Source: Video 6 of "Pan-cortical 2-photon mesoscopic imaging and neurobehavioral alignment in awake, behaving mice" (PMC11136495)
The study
The authors build headposts, cranial windows and mounts for calcium imaging over most of the mouse dorsal and lateral neocortex, and assign imaged neurons to areas of the Allen cortical map.

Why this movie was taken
One-photon widefield sensory mapping is used to align each brain to the map. This is a side mount mouse (tilted view, mainly right cortex) expressing GCaMP6s (brighter when calcium rises) in excitatory neurons, under isoflurane (1.5-3% stated for the side mount mapping sessions). Top left: pixelwise dF/F for a single trial, labelled 0.5x speed; A, P, L, R are directions, ml is midline, and the dashed circle is labelled V1 (primary visual cortex). Top right: the left-side full-field black-and-white noise pattern; a small corner square marks timing for a photodiode. Bottom: mean dF/F (%) inside the circle, 0-2 s; dashed vertical line at 1 s, stimulus onset. A mean map of 30 responses (8.4 s inter-trial interval) with a colour bar is overlaid at the end. The companion dorsal mount movie was recorded at 50 Hz; no scale bar is given.

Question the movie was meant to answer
Does cortical fluorescence change with the visual stimulus, and if so where and when?

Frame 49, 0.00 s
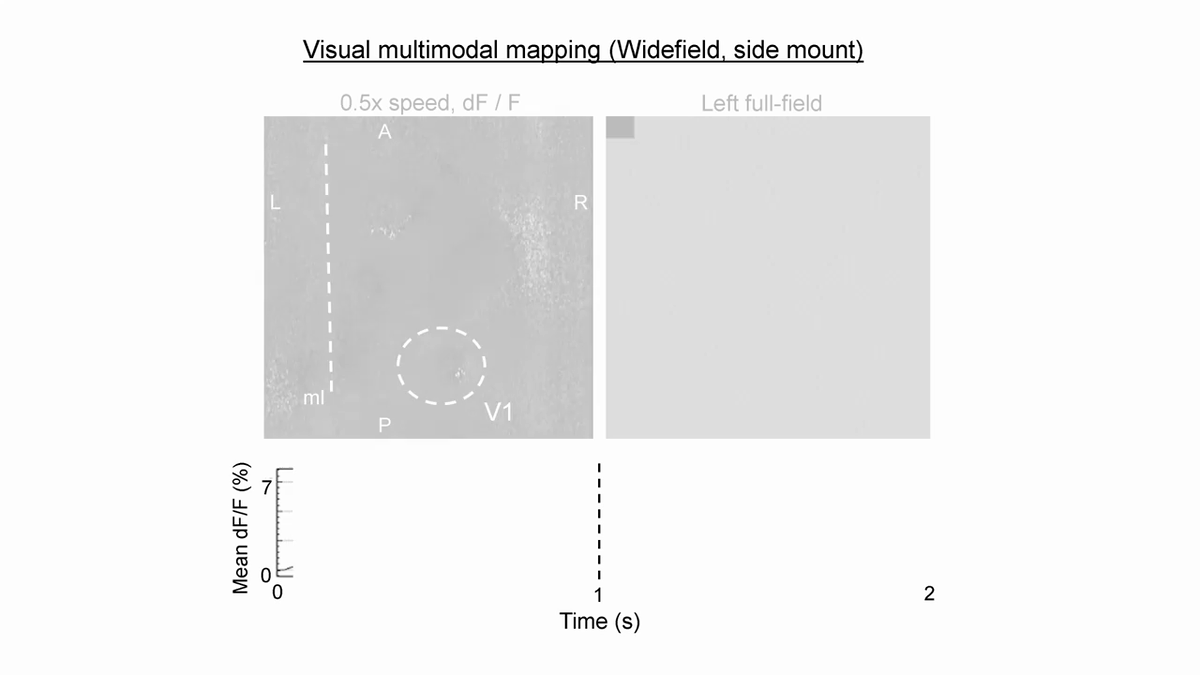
The excitatory neurons of this mouse's right neocortex carry GCaMP6s, so each patch of cortex brightens when calcium enters spiking cells and their active dendrites and axons. One-photon widefield imaging pools thousands of these cells per region, weighted toward the upper layers, and the readout is population activity rather than single neurons. Signals from the left visual field normally cross at the optic chiasm, relay through the right lateral geniculate nucleus and reach layer 4 of right V1, then spread to superficial layers and higher visual areas. A left-side noise pattern should therefore test whether the circled posterior region responds, and when. Isoflurane dampens cortical firing and feedback but usually spares some early sensory drive, while GCaMP6s reports spikes with a slow rise and a decay of hundreds of milliseconds or longer.

Right now the cortex is at pre-stimulus baseline: the left-field screen is blank, mean dF/F in V1 sits near zero, and no area shows a coherent rise, although the movie's fade-in mutes contrast. The grainy speckles at the lateral cortex, near the midline and inside V1 are probably noisy dF/F from dim pixels or vessels, since coordinated population activity should look smoother.

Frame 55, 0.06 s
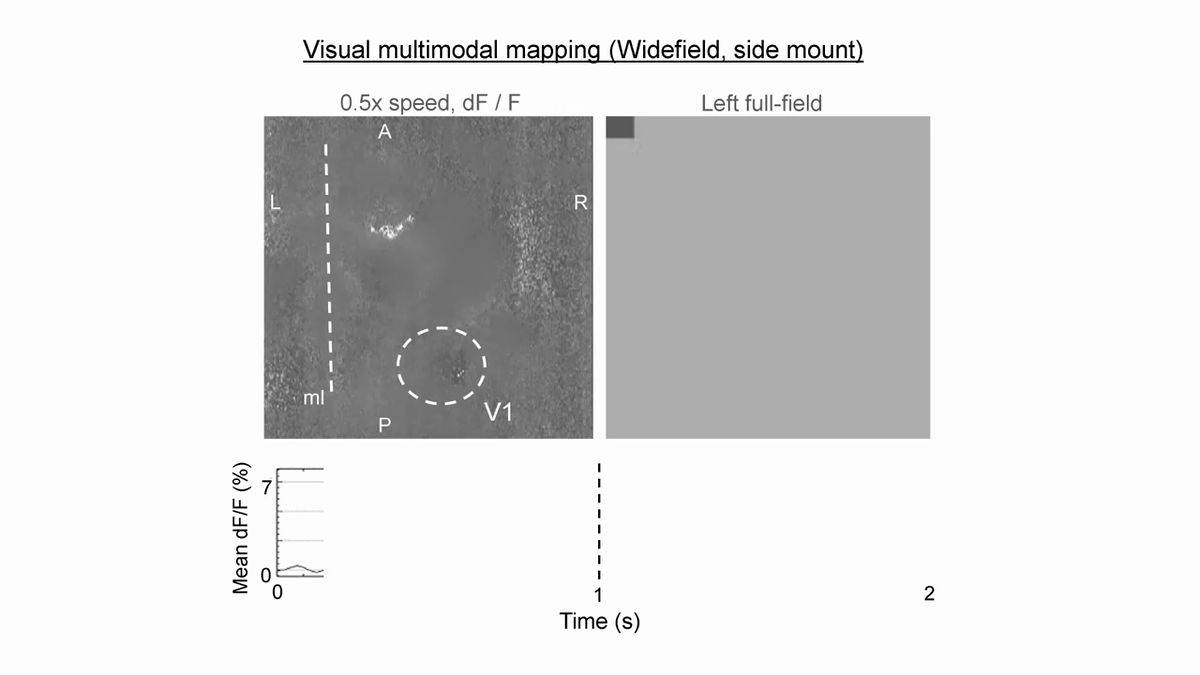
V1 is still unstimulated: the left-field screen is uniform and the trace, by its own axis, has reached only about 0.14 s, well before onset at 1 s. Mean dF/F there makes a small bump of roughly half a percent or less and is back near its starting level within about 0.1 s. GCaMP6s in spiking neurons usually decays over several hundred milliseconds, so a fall this quick probably reflects heartbeat-linked blood volume changes, slight brain pulsation or noise more than a population calcium burst, although weak spontaneous activity cannot be excluded.

The small speckle cluster inside V1 brightens and fades over the same interval without spreading into neighbouring cortex. A jagged anterior cluster is now stronger, but it stays confined, which fits a vessel edge or dim pixels better than a recruited cortical area. The overall darkening is the movie's fade-in, not falling calcium.

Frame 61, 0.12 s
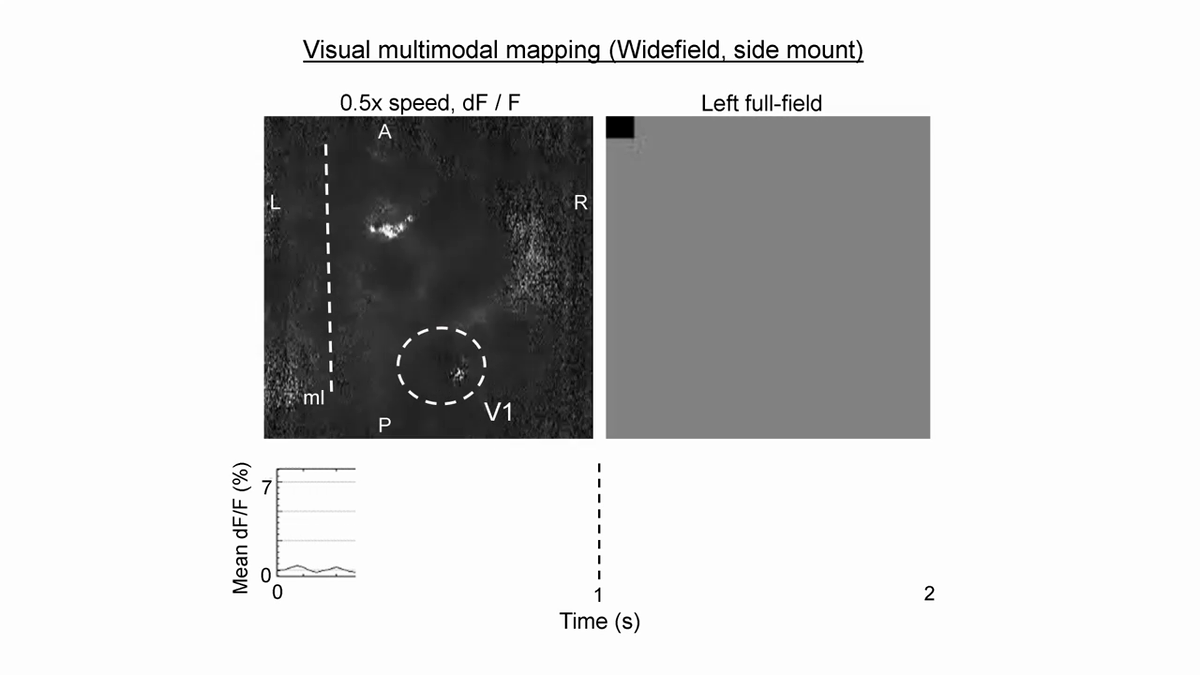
V1 remains at its pre-stimulus baseline, and its mean dF/F now shows a second small bump, again about half a percent or less. The peaks fall near 0.06 and 0.18 s on the trace axis, roughly 8 per second, which is within the usual heart rate of an isoflurane-anesthetized mouse. This strengthens the heartbeat reading: each pulse probably changes blood volume and shifts the brain slightly, altering the light absorbed and collected. Two cycles are too few to prove it, and no hemodynamic reference is shown.

The anterior cluster, the lateral speckles and the spot inside V1 all dim and then brighten together around the second bump. Such distant sites changing in step fit a shared pulse or motion better than separate local bursts of firing. Cortex just anterolateral to V1 also brightens faintly and more smoothly, then weakens. Weak spontaneous activity is possible there, but the left-field screen is still blank, so it is not visually evoked.

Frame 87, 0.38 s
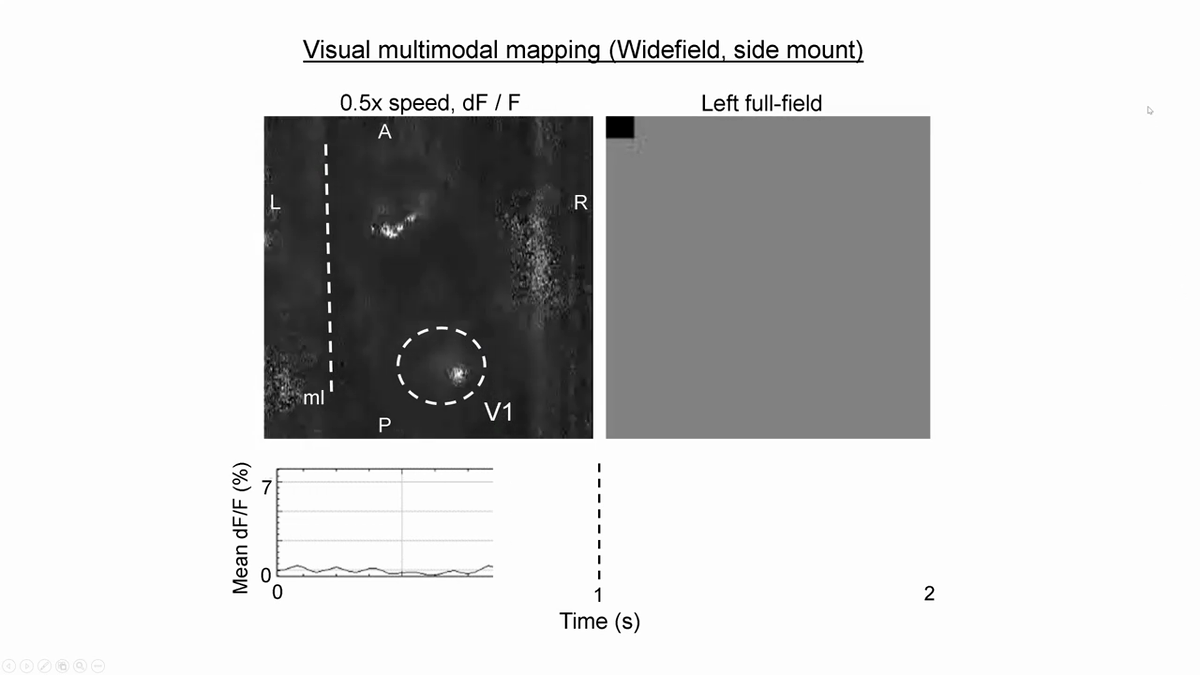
V1 is still at its unstimulated baseline: the trace has reached about 0.67 s, the left-field screen is blank, and mean dF/F stays below about 1%. The small bumps continue near 0.3, 0.4, 0.55 and 0.66 s, so about six cycles now recur at roughly 8 per second. That regularity strengthens the heartbeat reading, since spontaneous cortical bursts under isoflurane are usually less regular and GCaMP6s would blur them.

A slower dip now underlies the pulse. V1 and the anterior site darken together, the trace bottoms near 0.45-0.5 s, and both then recover. Shared blood volume, breathing movement or a lull in spontaneous firing could each lower the signal, and this trial cannot separate them.

At the latest bump, the spot in V1 brightens with a faint, smoother halo. Weak spontaneous calcium activity may contribute, but the anterior and lateral sites brighten too, so a shared pulse or motion remains more likely. It cannot be visually evoked.

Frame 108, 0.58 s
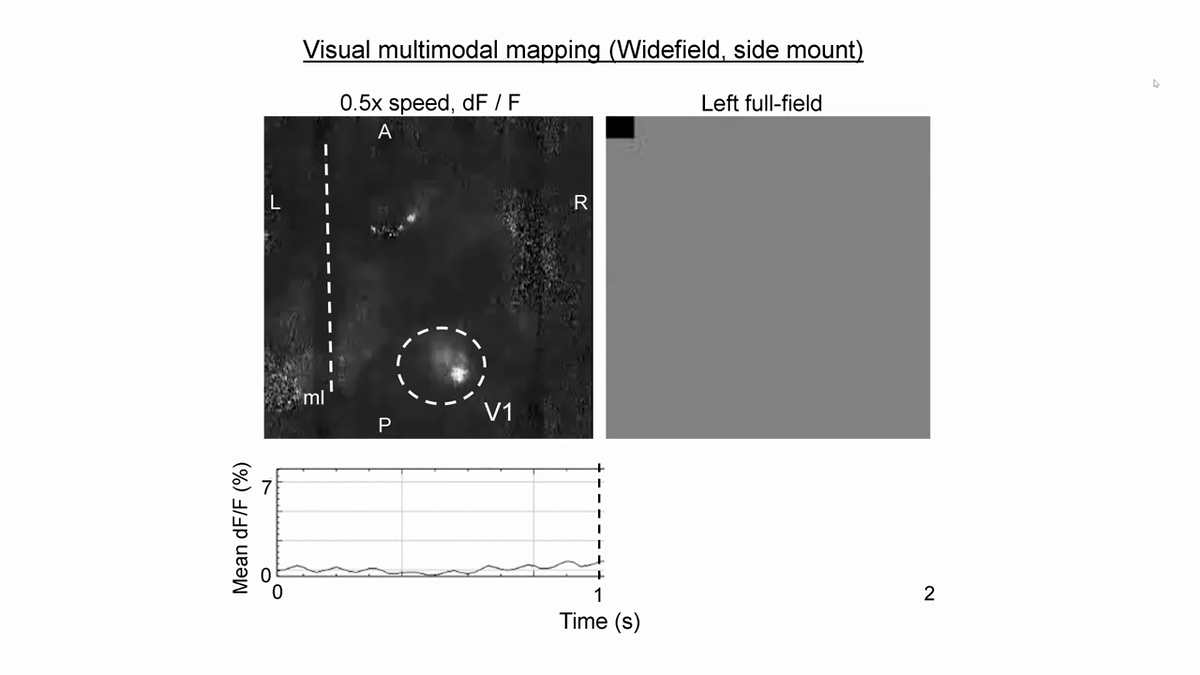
V1 excitatory neurons probably begin a weak, local rise in calcium before any visual drive arrives: the left-field screen is still blank as the trace reaches the 1 s onset line. The heartbeat-like ripple continues, with peaks near 0.78 and 0.9 s, but each trough now sits higher, and mean dF/F climbs from near zero at about 0.5 s to roughly 1%.

V1 also separates from the shared pulse. Near 0.95 s the anterior site falls dark while V1 keeps a smooth halo beside its bright spot, and by 1 s that halo is stronger. I therefore revise my earlier preference for a purely shared pulse or motion here. A slow, spatially smooth buildup fits GCaMP6s summing spontaneous firing, which persists in bursts under isoflurane. Local blood volume change, temporal filtering or a small error in stimulus timing remain possible. This rise is small, so a visual response must clearly exceed it.

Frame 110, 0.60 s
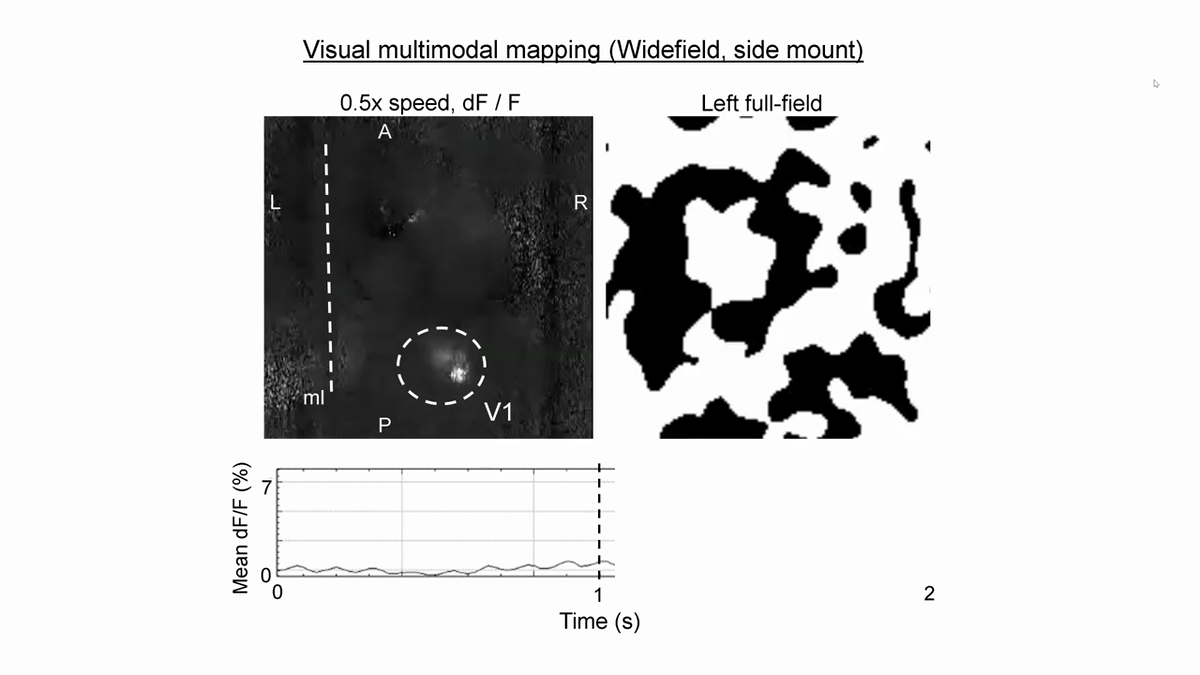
The left-field noise pattern has just appeared, and the corner timing square has switched from black to white. V1 shows no distinct visual response yet. The trace ends only about 50 ms past onset, and mean dF/F crests near 1.0 s at about 1%, then dips slightly. That crest falls about 0.12 s after the one near 0.9 s, so it fits the ongoing heartbeat-like ripple.

Silence this early is expected. Phototransduction, retinal processing and the thalamic relay delay the first V1 activity: in other isoflurane-anesthetized mice a flash evoked it at about 56-74 ms, earlier under deep than light anesthesia, and deep anesthesia added a second component near 130 ms (PMC3504086). Calcium must then build and GCaMP6s brighten, which adds tens of milliseconds more.

The smooth halo and bright spot in V1 persist while the anterior site loses brightness, so the weak pre-stimulus elevation carries over and should count as baseline. The pattern's appearance at the onset line also makes a large stimulus-timing error less likely as its cause.

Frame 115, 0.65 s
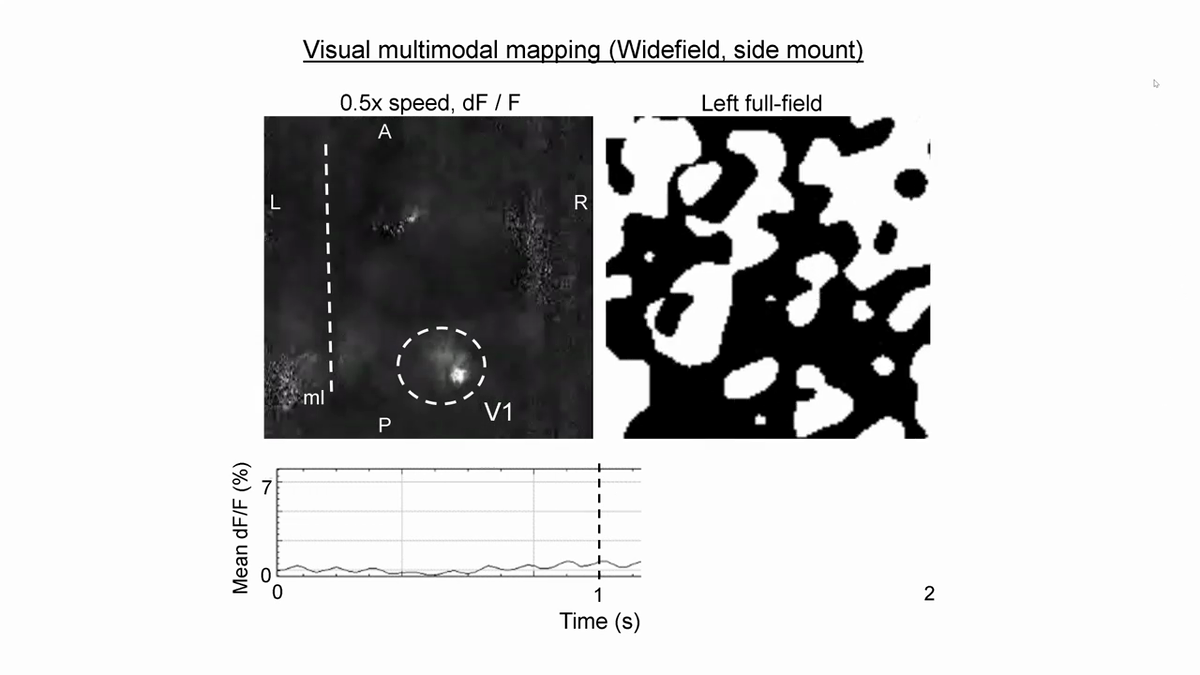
V1 still shows no clear visual response about 0.13 s after the left-field noise pattern appeared. Mean dF/F in the circle falls after its crest near 1.02 s, then climbs back to roughly 1%, only matching that crest. The timing fits the next beat of the heartbeat-like ripple, and the intervening trough is about as high as the one just before onset, so the underlying level has not clearly risen.

Distant cortex supports this reading: the anterior site goes dark and then rebrightens as V1 does, and posterior cortex outside the circle lightens faintly too. A shared blood-volume pulse or brain movement probably explains most of the upswing.

Retinal and thalamic signals have probably begun to reach V1 by now, since its first spikes usually come within about 0.1 s in mice. Early calcium entry could therefore be hidden in this rise, because GCaMP6s brightens slowly. A climb past the usual crest that outlasts one beat would reveal it.

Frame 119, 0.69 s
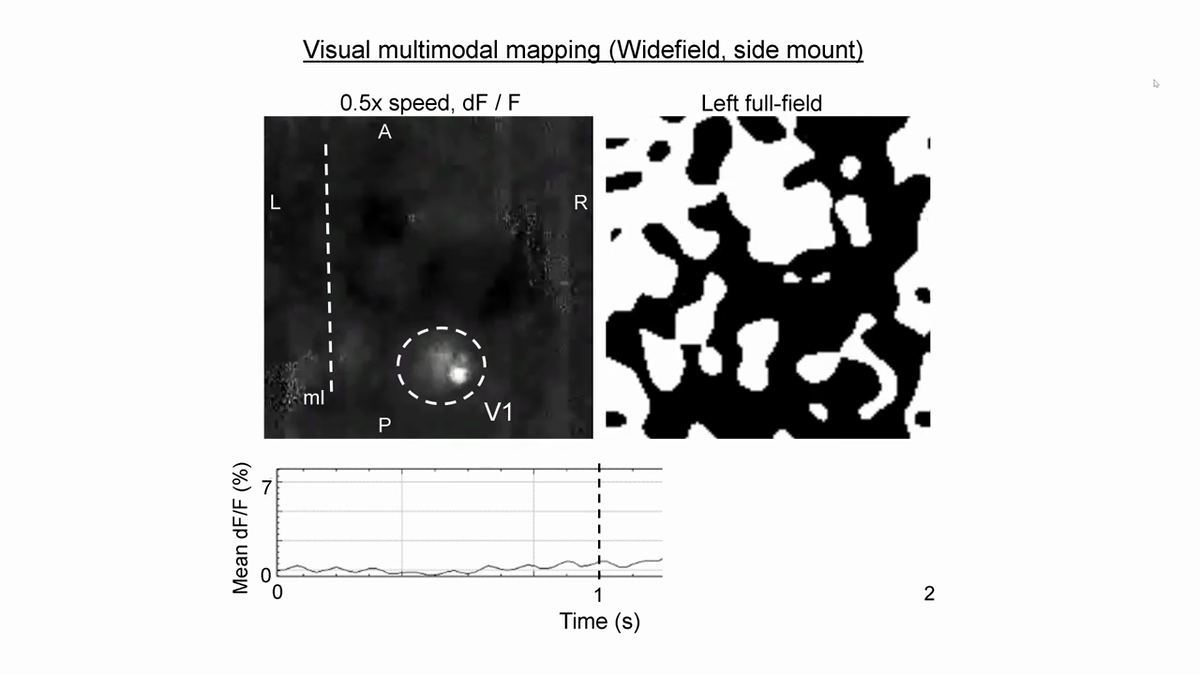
V1 excitatory neurons now probably begin their calcium response to the left-field noise, about 0.2 s after onset. Mean dF/F in the circle does not fall after the last heartbeat-like crest. It holds near 1% through the time when the next trough was due, then edges up to about 1.3%, slightly above any earlier crest.

V1 also parts from the rest of the cortex. The anterior site and the cortex between it and V1 darken, while the V1 halo brightens smoothly and fills more of the circle, extending medially from the bright spot. A shared pulse or motion should not lift V1 alone. Local blood flow usually follows firing by about half a second or more, so it is an unlikely cause.

The delay fits retinal and thalamic relay, then layer 4 passing drive to superficial cells whose GCaMP6s brightens slowly. The gain is still small, and the pre-stimulus buildup could contribute, so a continued climb is needed to confirm it.

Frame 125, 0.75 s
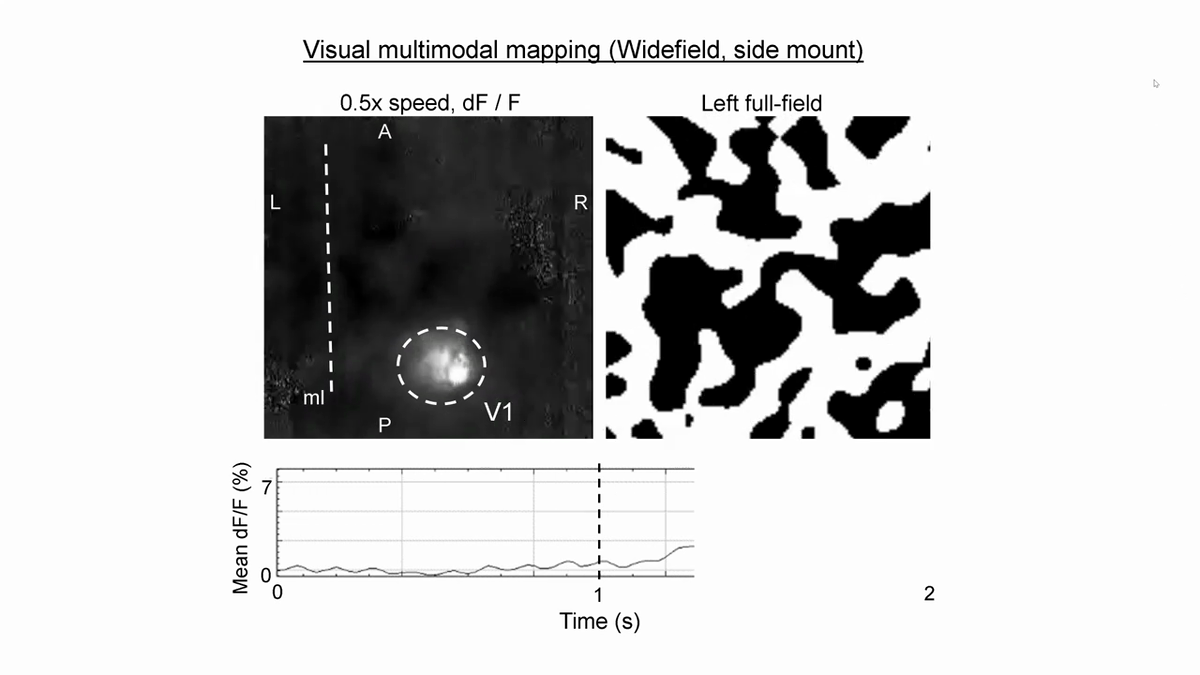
V1 excitatory neurons are now clearly responding to the left-field noise, as calcium builds about 0.2-0.3 s after onset. Mean dF/F in the circle climbs from about 1.3% to 2.3% within roughly 60 ms, about double any pre-stimulus crest, then levels off near 1.29 s. This confirms the start suspected in the last note.

The anterior site brightens briefly with the next heartbeat-like beat and fades again, whereas V1 keeps its gain and its smooth glow grows through most of the circle. The pulse probably steepened the climb, and its falling phase may explain the pause, so the plateau need not mean that firing has stopped.

Underneath, recurrent excitation among superficial cells probably adds to the thalamic drive, and GCaMP6s sums the spikes. A faint haze just anterior to the circle could be scattered light, neighbouring V1 or early higher visual area activity; cortex farther anterior stays dark, so the response remains local.

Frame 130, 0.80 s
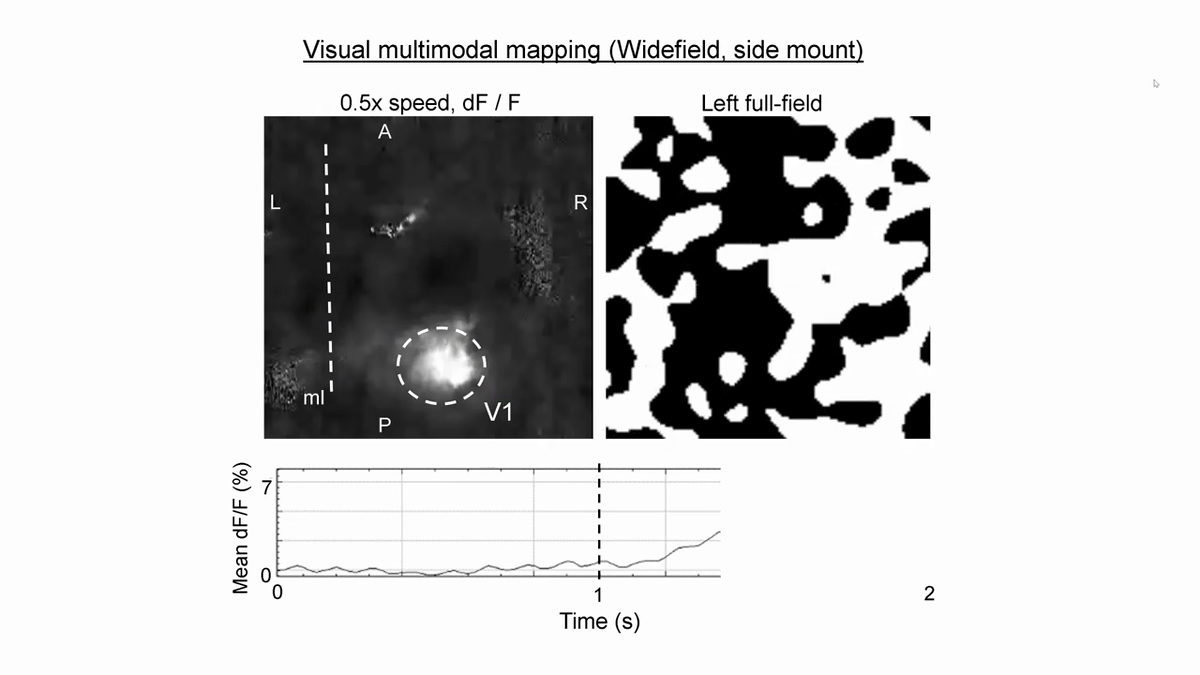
V1 excitatory neurons are still gaining calcium at about 0.3-0.38 s after onset, as mean dF/F leaves its pause and climbs from about 2.3% to 3.5%. This supports the earlier reading that the pause was the falling phase of a beat on top of a continuing rise. The anterior site rebrightens during the new climb, so the pulse probably steepens it again, but the pulse alone never added this much before onset.

Activity also fills in across V1: the glow, once strongest at the lateral spot, now covers most of the circle. A full-field stimulus should recruit much of the retinotopic map, and the shifting black-and-white pattern keeps renewing drive through ON and OFF pathways, so GCaMP6s can keep summing spikes.

Faint brightening now appears in a small patch at V1's anterolateral edge and in a haze toward the midline. Its uneven shape hints at higher visual areas receiving V1 output, but scattered light and the shared pulse remain possible.

